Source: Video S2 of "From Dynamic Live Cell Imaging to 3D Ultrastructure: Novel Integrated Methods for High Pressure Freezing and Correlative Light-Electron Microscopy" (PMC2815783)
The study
The authors develop a way to film living adherent cells by fluorescence microscopy, freeze them quickly and find the same cell again by electron microscopy. One test case is myotubularin (MTM1), a phosphoinositide phosphatase mutated in a congenital myopathy, in cells given an osmotic challenge.

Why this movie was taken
It follows the tagged protein live during the challenge. COS-1 cells (monkey kidney line) were transfected with human MTM1 carrying an N-terminal GFP tag; green shows where GFP-MTM1 is. The movie starts when normal culture medium is replaced by hypo-osmotic medium (described in the methods as 25% medium diluted with water), a condition reported to raise PtdIns(3,5)P2. Single fluorescence panel, 112 frames; the printed clock runs from 0 to 555 s, so about 5 s per frame if evenly spaced. A scale bar is drawn, but its length is not stated for this movie.

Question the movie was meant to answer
Does the distribution of GFP-MTM1 in the cell change after the switch to hypo-osmotic medium, and if so how, where and when?

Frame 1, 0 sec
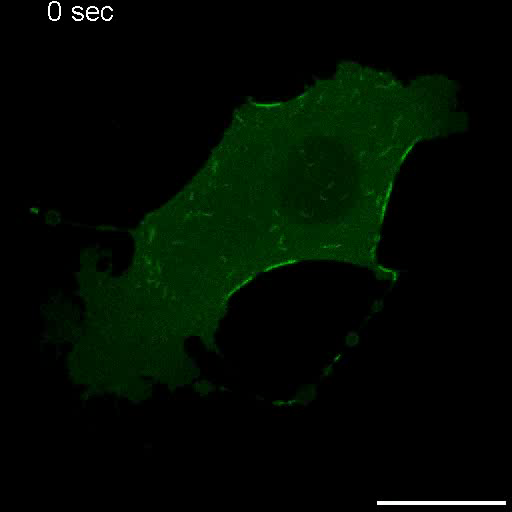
Myotubularin (MTM1) is a largely cytosolic phosphatase that removes the 3-phosphate from PtdIns3P and PtdIns(3,5)P2, lipids best known from endosomes. It can act only where it meets membrane, so its position indicates which membranes it can reach. In this COS-1 cell, GFP-MTM1 is mostly in the soluble pool: it fills the cytoplasm diffusely, out to the thin, spread lamella, and is weaker over the oval nucleus, which suggests that the fusion protein largely stays out of it.

A smaller fraction is already concentrated before any response could develop. It lines the smooth, concave edges between the cell's attachment points, marks short streaks scattered through the cytoplasm and over the nucleus, and dots the thin, beaded processes that tether the cell. The edge lines could be MTM1 bound to plasma membrane, or membrane folded or ruffled there and seen edge-on; without a membrane marker I cannot separate these. The streaks are probably small surface folds or membrane tubules, and overexpression may exaggerate them.

Dilute medium should now draw water in, swelling the cell and stretching its membrane, and this stress is reported to raise PtdIns(3,5)P2. The test is whether MTM1 leaves the cytosol for particular membranes, such as endosomes or the cell surface. No large labelled vacuoles are evident in the cell body yet.

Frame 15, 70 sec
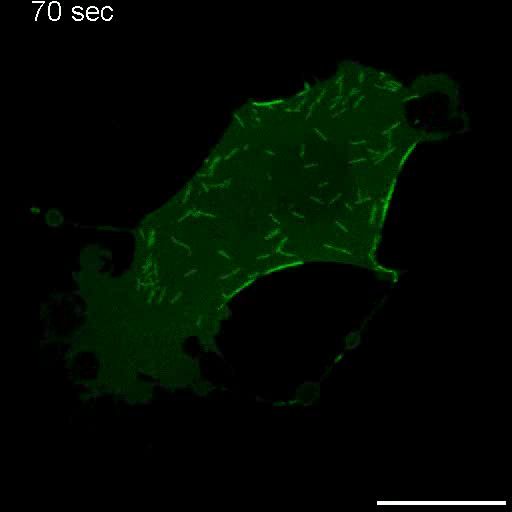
Within about a minute of the dilution, more GFP-MTM1 is concentrated in discrete rod-like structures while the diffuse pool dims. Faint early streaks brighten and lengthen almost in place, and new ones join them gradually, most densely near the cell margins; total rod length in the cell body nearly triples. This fits MTM1 moving from cytosol to membrane, perhaps drawn by rising PtdIns(3,5)P2, though no lipid is reported here. Water entry would also dilute the cytosol, and because nuclear contrast fades too, a focal shift toward the lower surface could sharpen the rods.

The tethers give the most direct sign of swelling: their MTM1-lined beads enlarge, the two largest by roughly 40% in profile. The cell outline hardly spreads, so any swelling of the body is probably in height. In other adherent cells, halving osmolarity needs only about 2% more membrane and leaves ruffles in place (PMC4490354), so slack folds could survive; it is the rods' growth that favours active recruitment or assembly, on tubules, narrow invaginations or folds.

By about 15 s, a rounded MTM1-poor area opens in one peripheral lobe and then enlarges, with smaller ones in the opposite lamella. Local lifting or thinning is possible. Vacuole-like dilations are less expected, since in those cells they formed when normal osmolarity was restored.

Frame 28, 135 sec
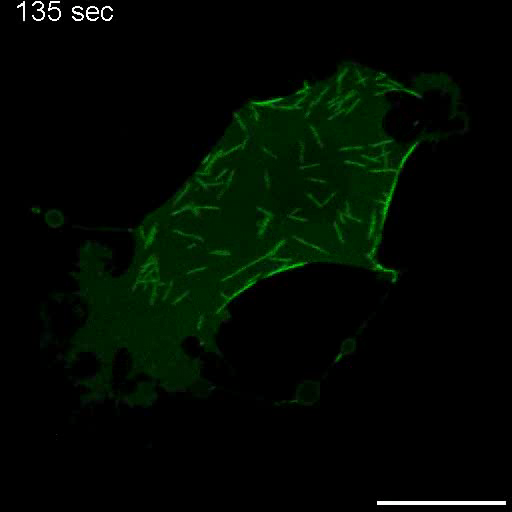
MTM1 now mainly extends the structures it already occupies rather than starting many new ones. Existing rods lengthen steadily into straight needles and keep much of their position. Two short rods over the nuclear region grow until they meet in a V, and segments beside the lower concave edge join by about 115 s into a long line parallel to it. The diffuse pool dims further, consistent with continued transfer from the cytosol, though dilution and bleaching may contribute.

Growth in place argues against a brief focal shift as the main cause, and against endosomes travelling and clustering. The straightness suggests a stiff form: narrow membrane folds or tubules, or perhaps MTM1 self-assembling into bundles, which overexpression could favour. Fluorescence cannot separate these.

The MTM1-poor area in the peripheral lobe pushes into the cell body, mostly after 90 s, and another opens in the opposite lamella by 115 s. Their borders mostly lack strong MTM1, so these areas and the rods look like separate responses to the dilution.

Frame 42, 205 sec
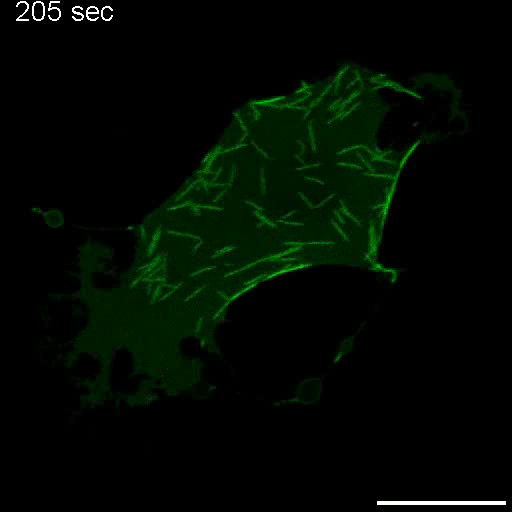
The MTM1 structures now rearrange as much as they grow. Several pivot while staying straight: a slanted rod above the lower concave edge swings nearly parallel to that edge by about 160 s, and a hooked cluster near the nucleus turns into an oblique rod. Crossed groups in the cell body and near the spread lamella become more nearly parallel, and upper-margin segments extend into a longer line. Turning without folding up suggests stiff units only loosely anchored. That fits tubules or MTM1-rich bundles better than fixed surface folds. Alignment could come from crowding in a thin layer or side-to-side attraction. Near the right edge, one rod seems to arch, though two rods meeting at a shallow angle would look the same.

The diffuse pool dims slightly, so net recruitment is probably slowing. The MTM1-poor area still advances slowly into the cell body, and the spread lamella becomes more ragged. The tether swellings diverge: the two larger ones become angular but are no smaller than at 135 s, while the smallest begins to narrow along its tether. Pulling along the tethers therefore explains the angular shapes better than a general loss of volume.

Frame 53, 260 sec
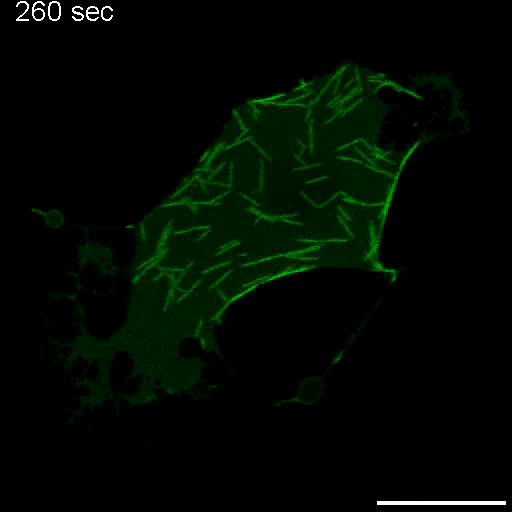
The MTM1 rods now mostly connect with one another, and few new ones appear. The V over the nuclear region gains a neighbouring rod at its tip, making a zigzag that reaches almost to the right concave edge. Near the spread lamella, crossed rods separate, and some line up with a rod above them into one long, kinked line by about 250 s. The joints keep sharp angles, so stiff units are probably meeting at their ends. Whether their membranes fuse or only touch cannot be resolved. Recruitment is slowing but not finished: total rod length rises only about 5%, yet rod signal still gains on the gently fading cytosol.

The spread lamella changes fastest. Between about 205 and 245 s, a small MTM1-poor area in its neck opens into one large, smooth-bordered gap, leaving a dim, lacy outer remnant. Local lifting or thinning fits better than simple retraction, because the remnant stays outside the gap. No rods line this border. Between about 215 and 245 s, the smallest of the three main tether swellings collapses to a thin process, probably by draining along the tether. The two larger ones are near their greatest size, so this loss is local rather than a general shrinkage.

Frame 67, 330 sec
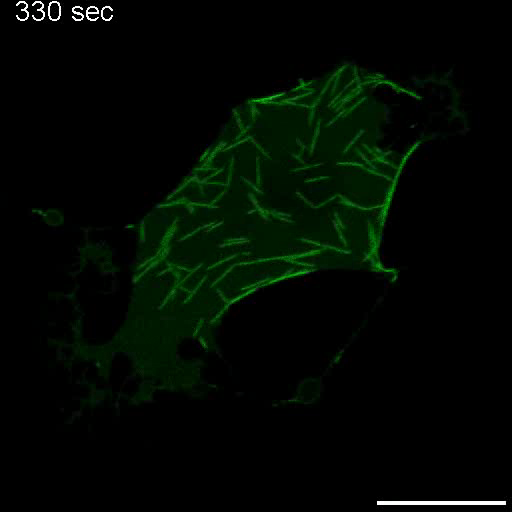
The MTM1 rods keep rearranging with little growth, and some of their joints now come apart. Near the right concave edge, an arched group opens at about 285–295 s, and one arm turns steeper and ends up as a free, straight rod. Above the nucleus, an upright rod tilts and parts from the segment over it. This weakens permanent membrane fusion for these contacts and favours reversible touching. Other contacts hold or form: the zigzag persists, and a short rod joins the long one above the lower concave edge into a kinked line. Neighbours rotate in different senses, so bulk flow or whole-cell movement is unlikely; loosely held units jostled individually fit better.

The diffuse pool is nearly steady, suggesting recruitment is close to a plateau. Meanwhile the peripheral remnants grow dimmer and lacier, and MTM1-poor areas eat further into the lower lamella, still without rods along their borders. The peripheral response therefore continues after rod growth has largely stopped, supporting two separate processes.

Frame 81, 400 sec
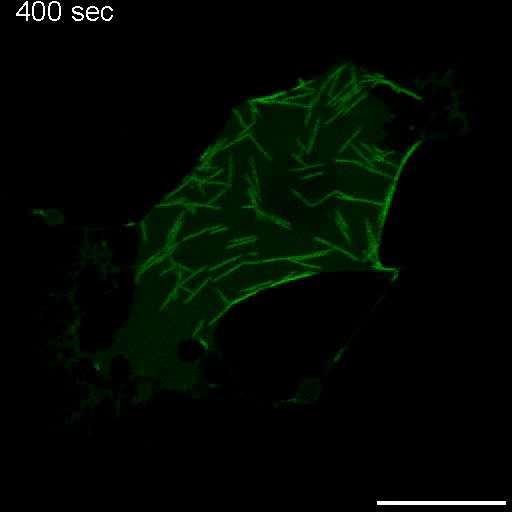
The MTM1 rods, now hardly growing, keep sorting themselves end to end and side by side. Beside the nucleus, toward the spread lamella, an upright rod tilts toward the short oblique ones below it while the loose, crossed cluster beneath narrows into a single arm. By about 375 s they form one kinked chain. Near the upper margin, neighbouring rods pack into a tighter parallel bundle. The sagging right arm of the zigzag straightens while its corners stay sharp, so the rods seem to bend and recoil like stiff elastic elements. Contacts that form without growth suggest lateral attraction, between MTM1 coats or membranes, though crowding remains possible.

The diffuse pool and the rods now fade slowly together, consistent with bleaching over a recruitment plateau. At the lower lamella, MTM1-poor areas join and isolate dim cytoplasmic patches from the cell body, yet one round area close to the concave edge barely changes, so expansion is local.

The two large tether swellings, biggest at about 225–250 s, have been shrinking since, and the nuclear shadow, nearly lost by 200 s, is darkening again. Together these fit partial volume recovery, although cell-body volume is not measured and a focal change could contribute.

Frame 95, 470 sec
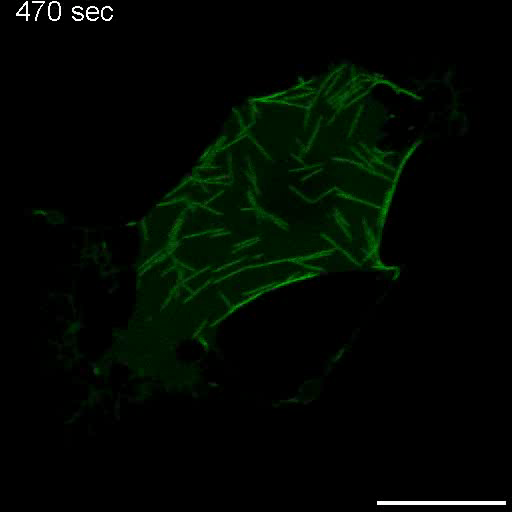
The MTM1 rods have almost stopped growing but remain mobile, pivoting and exchanging partners. Near the right concave edge, the straight rod that came free at about 295 s moves away from its old group, mostly between 435 and 455 s, and turns more steeply upward at about the same length. Movement without lengthening fits displacement of a preformed tubule or bundle better than fresh recruitment along a new path. Beside the nucleus, the chain formed by 375 s loosens into two overlapping segments, again favouring reversible contact over lasting fusion. Over the nucleus, a parallel pair closes into a narrow V. The zigzag persists, but its lower corner becomes rounder, so that joint may bend.

Rods and diffuse pool keep fading in step, which supports a recruitment plateau with bleaching. The lower lamella still loses ground: its MTM1-poor areas merge with the surrounding gap, leaving a tapering cytoplasmic tongue. Both tether swellings dim and shrink further, consistent with continued volume loss, although a focal change could contribute.

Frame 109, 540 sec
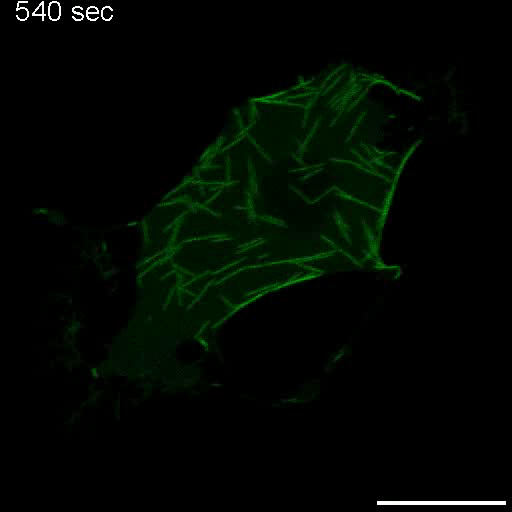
By nine minutes the MTM1 rods are in a mobile steady state, changing contacts with little net growth. Beside the nucleus, the loosened chain closes up again: its upper rod turns nearly upright and lines up with the segment below, making an L with the oblique rod by 540 s. The zigzag's rounded lower corner becomes sharp again. Contacts and joints that yield and recover support flexible, reversible touching between stiff units. Beside the lower concave edge, a short rod that already lay against the edge line at about 330 s still meets its end at a narrow angle, so rods can also contact the MTM1-rich margin for minutes; fusion is unresolved.

Cytosol, rods and peripheral remnants dim in parallel, so bleaching or focus is likelier than renewed recruitment. The tether swellings keep shrinking and the nuclear shadow is darker than at any earlier time, which still fits falling volume or a focal change. The round MTM1-poor area near the concave edge persists.

Overall, MTM1 did redistribute, mainly within the first few minutes, from diffuse cytosol into persistent rods rather than labelled vacuoles. Their membrane identity, and whether PtdIns(3,5)P2 drew MTM1 there, need lipid markers and electron microscopy.

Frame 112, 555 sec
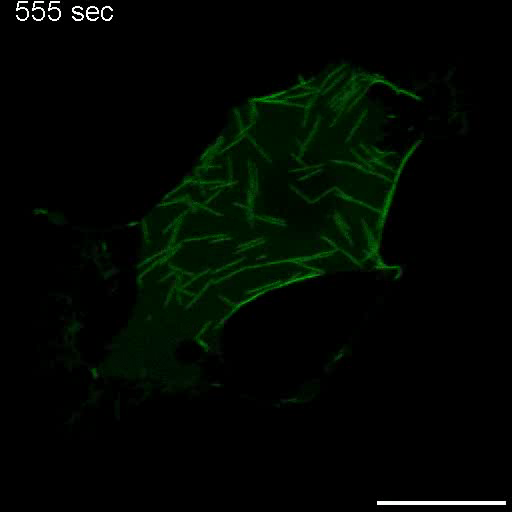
The MTM1 rods hold their arrangement over these last 15 s. The L beside the nucleus, the zigzag and the short rod touching the lower concave edge all keep their contacts, with only slight shifts in angle. No rod clearly grows, shrinks or appears, and the diffuse pool stays dim and level. Contacts that form and break over tens of seconds can therefore hold for at least this long, consistent with weak attraction or crowding rather than constant free tumbling.

The movie ends with MTM1 still on the rods and no visible return to the cytosol. Many cells begin to recover volume within minutes of hypo-osmotic swelling. The shrunken tether swellings hint that this cell may have begun to, but its body volume is not measured, and any recovery has not dismantled the rods. In another cell of the same study, going back to normal medium made most rods disappear and restored the diffuse pool within about a minute. Rods there depend on continued dilution, so persistence here probably means that the osmotic condition, and whatever membrane or lipid change it causes, is still in force, rather than that MTM1 has locked into irreversible assemblies.

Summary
Myotubularin (MTM1) removes the 3-phosphate from PtdIns3P and PtdIns(3,5)P2 and must reach membrane to do so. At 0 s, GFP-MTM1 was mostly soluble, with small fractions along the concave cell edges and in short streaks. After dilution, the streaks brightened and lengthened almost in place and new ones appeared, while the diffuse pool dimmed. By 135 s, straight rods crossed the cell body. Total rod length grew about fivefold and levelled off by about 260 s; rod signal relative to cytosol levelled by about 300 s, after which both faded together, consistent with a recruitment plateau plus bleaching. The rods then pivoted, aligned, met end to end and sometimes separated, behaving like stiff, loosely held units; they remained at 555 s.

A second response ran alongside. From about 15 s, MTM1-poor areas opened in the thin periphery; a large gap opened in the spread lamella at about 205–245 s, and the clearing continued after rod growth had stopped. Lifting or thinning could explain it. The tether swellings enlarged over the first minutes; the smallest collapsed at about 215–245 s, and the two largest shrank after about 250 s. The nuclear shadow faded and later returned. These suggest swelling followed by partial recovery, but neither cell-body volume nor lipid was measured.

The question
Yes, the distribution changes: GFP-MTM1 shifts from mainly diffuse cytosol to rods throughout the cell body, densest near its margins, while the edge lines persist and brighten modestly at first. The frames at 0 and 135 s show the change most clearly; 330 s shows the plateau and 470–555 s the persistence. The movie answers how, where and when clearly for this one cell, but only partly answers what the change means. Rod growth in place argues against focus alone, although dilution, bleaching and focus may contribute to cytosolic dimming. This cell has no control of its own, but in another cell of the study rods formed on each of three exposures to dilute medium and mostly disappeared within about a minute of each return to normal medium. That makes dilution the likely cause and the assembly reversible. Membrane identity and any role of PtdIns(3,5)P2 remain unresolved here.

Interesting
1. The rods grow from existing streaks and stay straight while pivoting. They could be MTM1-coated tubules, narrow membrane folds or overexpression-driven bundles. I am confident of the behaviour, not the structure. Correlative electron microscopy, a membrane dye, and low-expression or lipid-binding-mutant MTM1 would help distinguish them.

2. Rod contacts form and come apart: an arched group opens at about 285–295 s, and the chain beside the nucleus loosens by 470 s, then realigns into an L by 540 s. This suggests reversible attraction or crowding rather than fusion; I am moderately sure, since touching and overlap look alike here. Faster, volumetric super-resolution imaging and photobleaching across joints would test continuity.

3. Peripheral MTM1-poor areas expand without rods along most of their borders and outlast rod growth. Local lifting or thinning is likelier than vacuole-like dilation, which in other adherent cells followed the return to normal osmolarity (PMC4490354). In the second cell, round profiles that appeared during dilution were rimmed with MTM1, unlike these borders. I am fairly sure the two responses differ in timing, less sure they are independent. A plasma-membrane marker with interference reflection imaging would test this.

